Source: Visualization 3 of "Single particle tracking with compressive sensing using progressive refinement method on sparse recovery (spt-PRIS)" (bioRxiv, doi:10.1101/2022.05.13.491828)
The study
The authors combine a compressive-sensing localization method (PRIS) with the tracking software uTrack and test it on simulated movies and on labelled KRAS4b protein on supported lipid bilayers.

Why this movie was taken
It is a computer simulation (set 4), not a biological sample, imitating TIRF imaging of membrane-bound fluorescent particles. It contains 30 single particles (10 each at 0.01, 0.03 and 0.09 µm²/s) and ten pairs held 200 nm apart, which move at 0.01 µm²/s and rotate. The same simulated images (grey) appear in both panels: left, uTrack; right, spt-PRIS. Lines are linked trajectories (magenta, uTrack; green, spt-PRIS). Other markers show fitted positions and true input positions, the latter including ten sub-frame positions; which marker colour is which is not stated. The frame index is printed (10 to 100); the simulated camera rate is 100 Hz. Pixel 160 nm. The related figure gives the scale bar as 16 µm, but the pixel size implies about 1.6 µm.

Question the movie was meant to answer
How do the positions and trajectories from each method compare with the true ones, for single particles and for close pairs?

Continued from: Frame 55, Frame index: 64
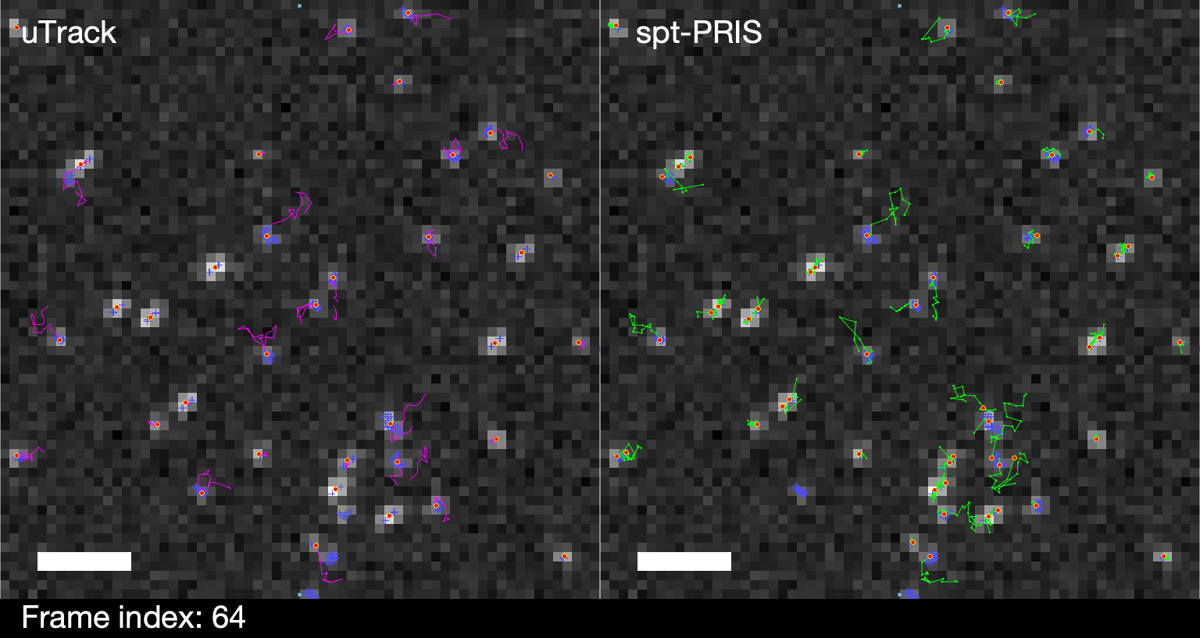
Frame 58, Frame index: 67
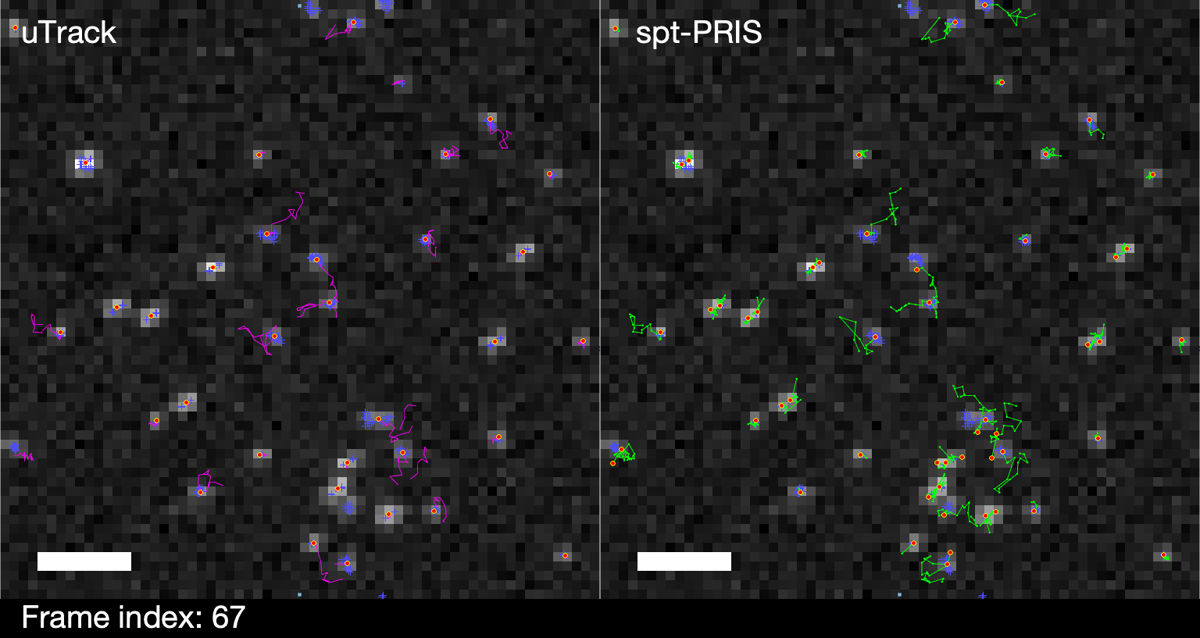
Tethered pairs persist while chance encounters overlap and part within 30 ms. The upper-left visitor merges completely with its pair by 66, forming a bright trimer-like spot that uTrack reports as one position. Nearby contacts still look like collisions: the bottom mobile single parts from its slow neighbour, to about 0.7 µm, and the central duo opens to roughly 0.8 µm. The former lower visitor still sits about 0.4 µm from the second lower pair, unfitted by uTrack.

At the bottom, the mobile single's uTrack path now runs into the slow particle, suggesting a swapped identity. On a real membrane, that would look like a fast molecule suddenly immobilizing.

The two converging lower singles still overlap as a stretched spot. uTrack gives one position; spt-PRIS scatters several fits nearby, some on empty membrane. It recovers the lower-left single but doubles the bottom mobile one.

At 67 a top-edge single also has a sub-frame position at the bottom edge, strong support for periodic boundaries.

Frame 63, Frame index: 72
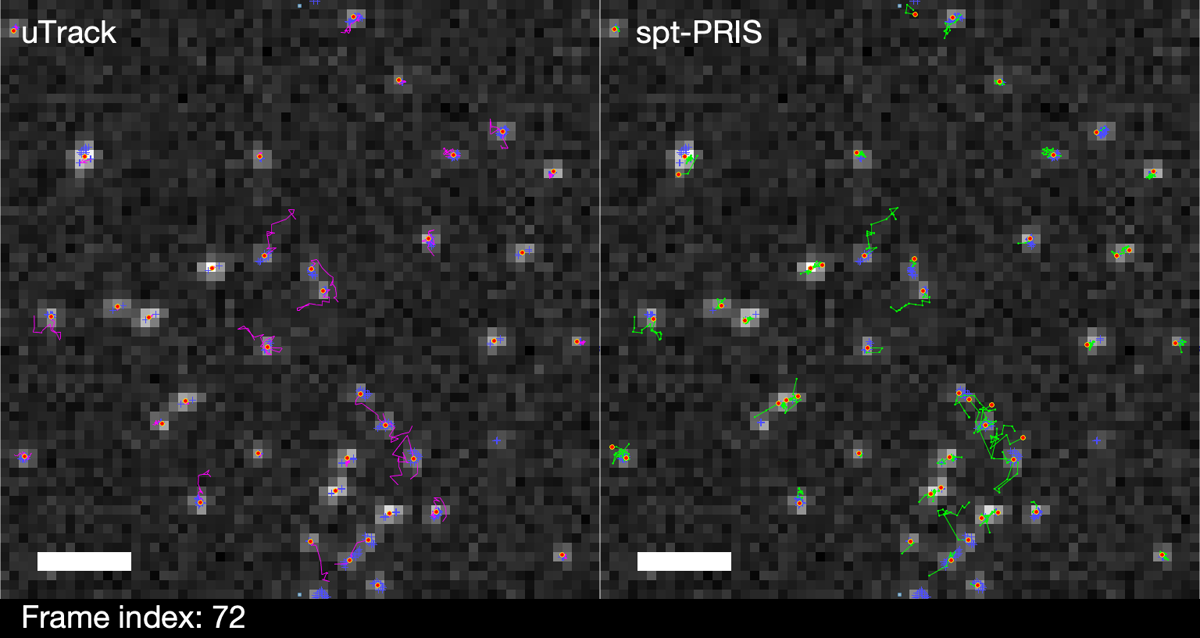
The lower converging singles part, so their close contact was a collision. Their stretched spot at 67 opens from 69, and by 72 they and a third mobile single form a loose row, about 0.65 to 0.75 µm apart. uTrack resolves all three from 70, whereas spt-PRIS still scatters extra fits around them and criss-crosses their paths, which would overstate both cluster size and mobility.

The visitor beside the second lower pair also leaves, after about 0.1 s there, and meets the bottom mobile single. Their tracks smear together at 71, then separate to about 0.45 µm. uTrack briefly fits one position, then recovers both. The upper-left visitor stays with its pair throughout, about 70 ms so far, the closest overlap and the easiest to mistake for binding.

The central duo closes to about 0.4 µm, kept distinct by both methods, but spt-PRIS misses a lower-left single and by 72 splits only four of the ten tethered pairs correctly. A lower-right slow single dims at 72 to about half the usual slow-particle signal, and neither method fits it, probably because of photon noise.

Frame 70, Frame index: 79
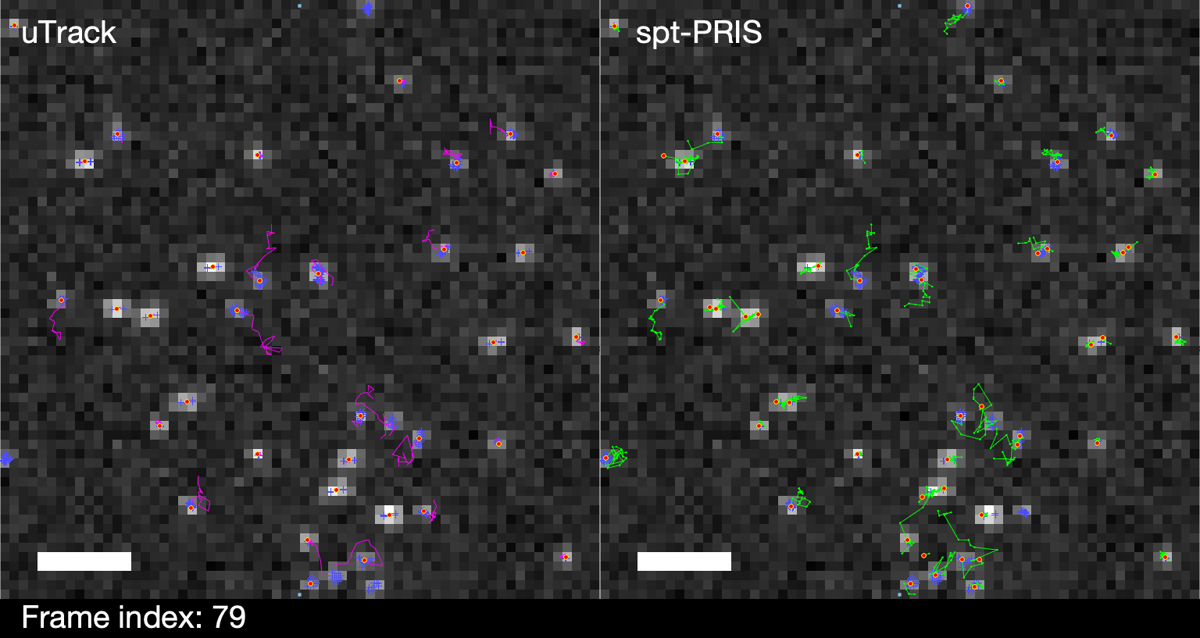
The upper-left visitor finally leaves its tethered pair: still overlapped at index 74, it is about 0.7 µm away by 76. Its stay of roughly 80 to 100 ms therefore ends as a collision, though on a real membrane it could have passed for brief binding. The pair remains together. uTrack refits the visitor but without its earlier path, while spt-PRIS links it to the pair and adds a fit on empty membrane.

The central duo now merges, to within about 0.1 to 0.25 µm, making it the newest false dimer candidate. From 73 to 79 uTrack gives it one position, whereas spt-PRIS keeps two.

The lower trio rearranges: its uppermost member slips between the other two, and uTrack misses it at 78 to 79, as spt-PRIS does at 79. uTrack also misses two mobile singles near the bottom at 79, which spt-PRIS fits alongside spurious positions.

spt-PRIS is also weak on true dimers here, splitting three of the ten tethered pairs at 73 and five at 79. The faint lower-right single recovers near-normal signal and is fitted by both again, consistent with photon fluctuation.

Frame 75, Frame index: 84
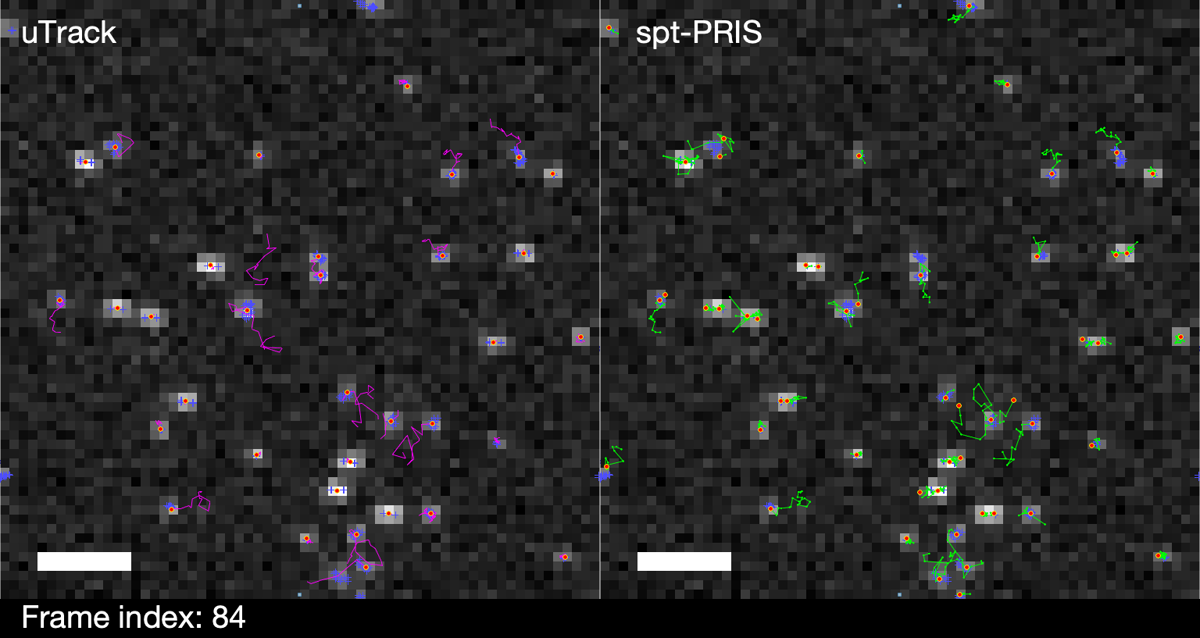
The free singles again exchange neighbours by chance while the tethered pairs barely drift. Two central singles stay 0.6 to 0.75 µm apart until 82, then close within 20 ms and merge at 83 to 84. uTrack reduces them to one position, whereas spt-PRIS keeps two. This is a new false dimer candidate, so its residence time will matter.

The older central duo meanwhile opens to about 0.3 µm by 84, so its contact, the longest overlap among free singles so far, also looks like a collision. Here uTrack resolves both, while spt-PRIS fits only the lower one, so spt-PRIS does not win every close approach.

In the lower trio, two members overlap at 80 to 81 and then part. uTrack fits all three from 82, but spt-PRIS still places positions on empty membrane. It also doubles the upper-left visitor, which stays clear of its pair.

At 84, true positions appear at both side edges, suggesting that the periodic boundary also wraps sideways.

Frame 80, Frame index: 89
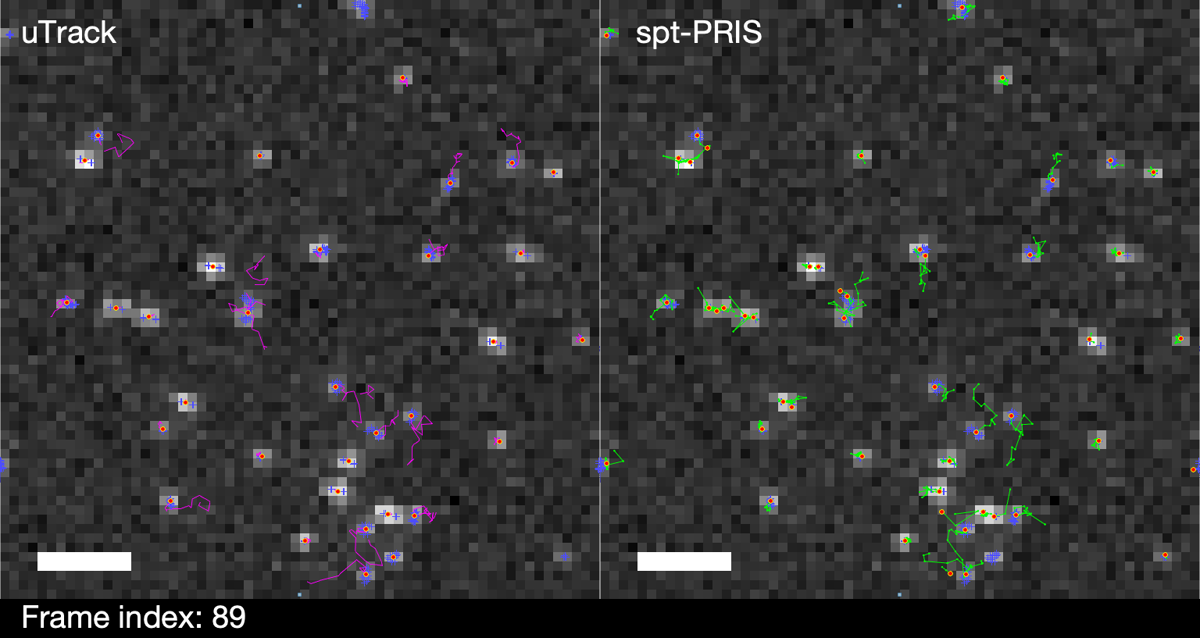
Two chance contacts between free singles now prove intermittent. The older central duo overlaps again from index 86 to 89 after its brief opening. The newer duo opens to about 0.3 µm at 86, enough for uTrack to resolve both, then closes slightly by 87 and is merged again. On a membrane, such opening and reclosing could pass for weak, reversible dimerization, yet no binding was simulated. uTrack reports one position whenever either duo closes, whereas spt-PRIS usually keeps two.

At the bottom, several mobile singles pile up near the boundary at 86 to 87, then scatter. By 89 uTrack resolves all three, while spt-PRIS misses one and adds a position on empty membrane. In the lower trio, its extra fits have cleared, so both methods agree.

The upper-left visitor overlaps its pair at 86 and sits about 0.5 µm away by 89, another collision. A different single closes on the first lower pair, from about 0.7 to 0.4 µm, still distinct in both. The pairs barely drift, but spt-PRIS splits only three of the ten at 88 and five at 89.

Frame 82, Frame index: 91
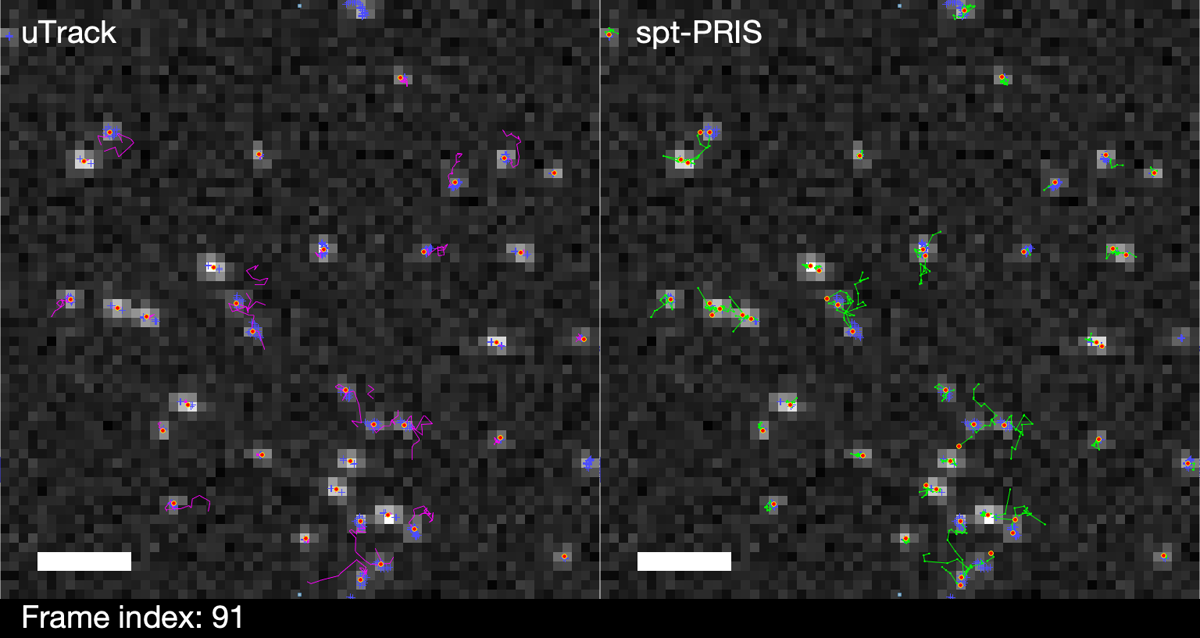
Free singles keep drifting apart, while the tethered pairs hold together, over these 20 ms. The more left-lying of the two central duos stays merged at index 90, then opens to about 0.6 µm by 91, ending its latest overlap as a random walk would. uTrack goes from one position to both partners; spt-PRIS also finds both but doubles the upper one. The upper-left visitor likewise withdraws from its pair to about 0.65 µm, and spt-PRIS gives it two fits.

In the lower trio, two members close to about 0.55 µm and both methods keep them distinct, though spt-PRIS adds a position on empty membrane, so its clean result at 89 did not last.

A different slow single, near the lower-right corner, is faint at 89 to 90, fitted then only by spt-PRIS and by both at 91, again consistent with photon noise. Conversely, spt-PRIS loses a right-edge single that uTrack keeps. Another mobile single passes from the left edge to the right, supporting sideways wrapping; at 91 only spt-PRIS fits it.

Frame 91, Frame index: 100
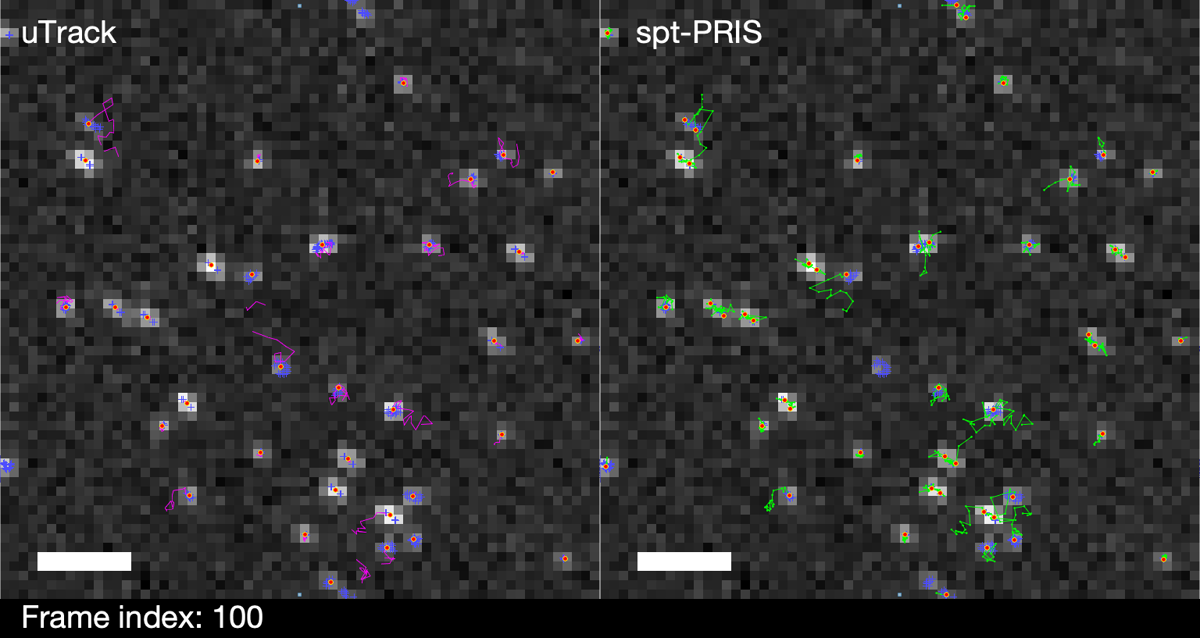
A mobile central single now collides with the left-of-centre tethered pair and escapes within about 60 ms. Having parted from its former partner, it reaches the pair by index 94, overlaps it to 98 and sits about 0.7 µm away at 100. uTrack first gives one position and later recovers the visitor. spt-PRIS follows the visitor but misses the former partner at 100, which uTrack fits.

At the bottom, another single, probably the original lower visitor, crosses the first lower pair from one side to the other between 92 and 98 and clears it, while two of the lower trio merge from 95 to 100. uTrack reports one position for that duo, and by 100 so does spt-PRIS. The other central duo reopens at 92 to 93, when uTrack resolves it, then stays closed: uTrack again gives one position, spt-PRIS two. Neither contact ends before the movie does, so endurance alone could suggest dimers.

All ten pairs turn together by about 20°, from nearly horizontal to about 40° off it, without separating. At the end, uTrack still collapses every tethered pair, whereas spt-PRIS splits all ten but doubles the upper-left single, trading missed dimers for false ones.

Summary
This is a simulated membrane, not a living one. Free particles diffuse independently, while tethered partners stay 200 nm apart and rotate, imitating monomers and dimers of an anchored protein such as KRAS4b. Over index 10–100 (about 0.9 s), mobile singles wander, wrapping around the field edges, while slow singles and pairs barely leave their places. The true positions fall into the described groups: ten pairs and ten singles each of slow, intermediate and fast mobility.

Free particles repeatedly meet by chance. One visits the lower pair (36–55), sometimes overlapping it and sometimes clear, then lingers beside a second pair to about 70. The upper-left visitor repeatedly meets its pair, once for 80–100 ms (about 65–74), then leaves. Another crosses the left-of-centre pair (94–98). One central duo merges at 73 and reopens only partly to the end; another is merged at 83–90; two of the lower trio are still merged at 100. No binding is described for free singles, so these contacts are collisions, whereas tethered pairs never separate. Recontact or a short shared residence alone would therefore not show affinity on a real bilayer; sustained co-movement is stronger evidence.

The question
Largely answered for this movie. The crosses are shared by both panels and the dots are not, so the crosses are taken as true. Both methods fit isolated slow singles once in about 96–97% of cases. For tethered pairs with no other particle within 0.65 µm, uTrack gives one position almost always (386 of 387 pair-frames), while spt-PRIS gives two in about 79% and one in 19%, with brief dips to three of ten pairs (58, 73, 88). uTrack also merges colliding singles and loses or swaps tracks (17, 67, 79). spt-PRIS keeps many of these apart, but doubles about 24% of isolated fast singles, 8% of intermediate ones and under 1% of slow ones, places about one fit per frame away from any particle, misses some particles (59, 100) and draws improbable links (29, 72). The trade is missed dimers for false ones. These rates come from one simulated movie read from its markers, and crowded fits cannot be counted reliably.

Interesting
1. All ten pairs turn together: near 20° off horizontal at 10, close to vertical at 43, horizontal again at 84 and about 40° off at 100. Their angles agree within a few degrees, about 2.2° per frame or 200° in 0.9 s, so the rotation is imposed and shared, unlike independent, random dimer rotation. I am confident of this. Giving each pair a random angle would challenge spt-PRIS more realistically.

2. Displayed mobilities do not match the assigned ones. With 160 nm pixels and 10 ms frames, true positions give about 0.8 and 0.28 µm²/s for the two mobile groups, roughly nine times 0.09 and 0.03; slow singles are near 0.01, and pair centres several-fold lower. No single scale or clock error explains all four, so a parameter differs from the description; the input file would settle it. spt-PRIS doubles the fastest singles most, probably because motion blur makes mobile monomers resemble dimers. Simulating singles alone at varied mobility and exposure would test that.

3. Non-binding contacts last tens of milliseconds and recur, mimicking weak dimerization. Live-cell work on dopamine D2 receptors reports resting dimers lasting about 68 ms, against chance colocalization of about 19 ms for a monomer control (PMC5913388), and chance overlap is a recognised problem for short events (PMC4643199). I am confident for this simulation, but not for KRAS4b. Compare contact-time distributions with a non-binding control at matched density and mobility, and use two-colour tracking to test for co-movement.

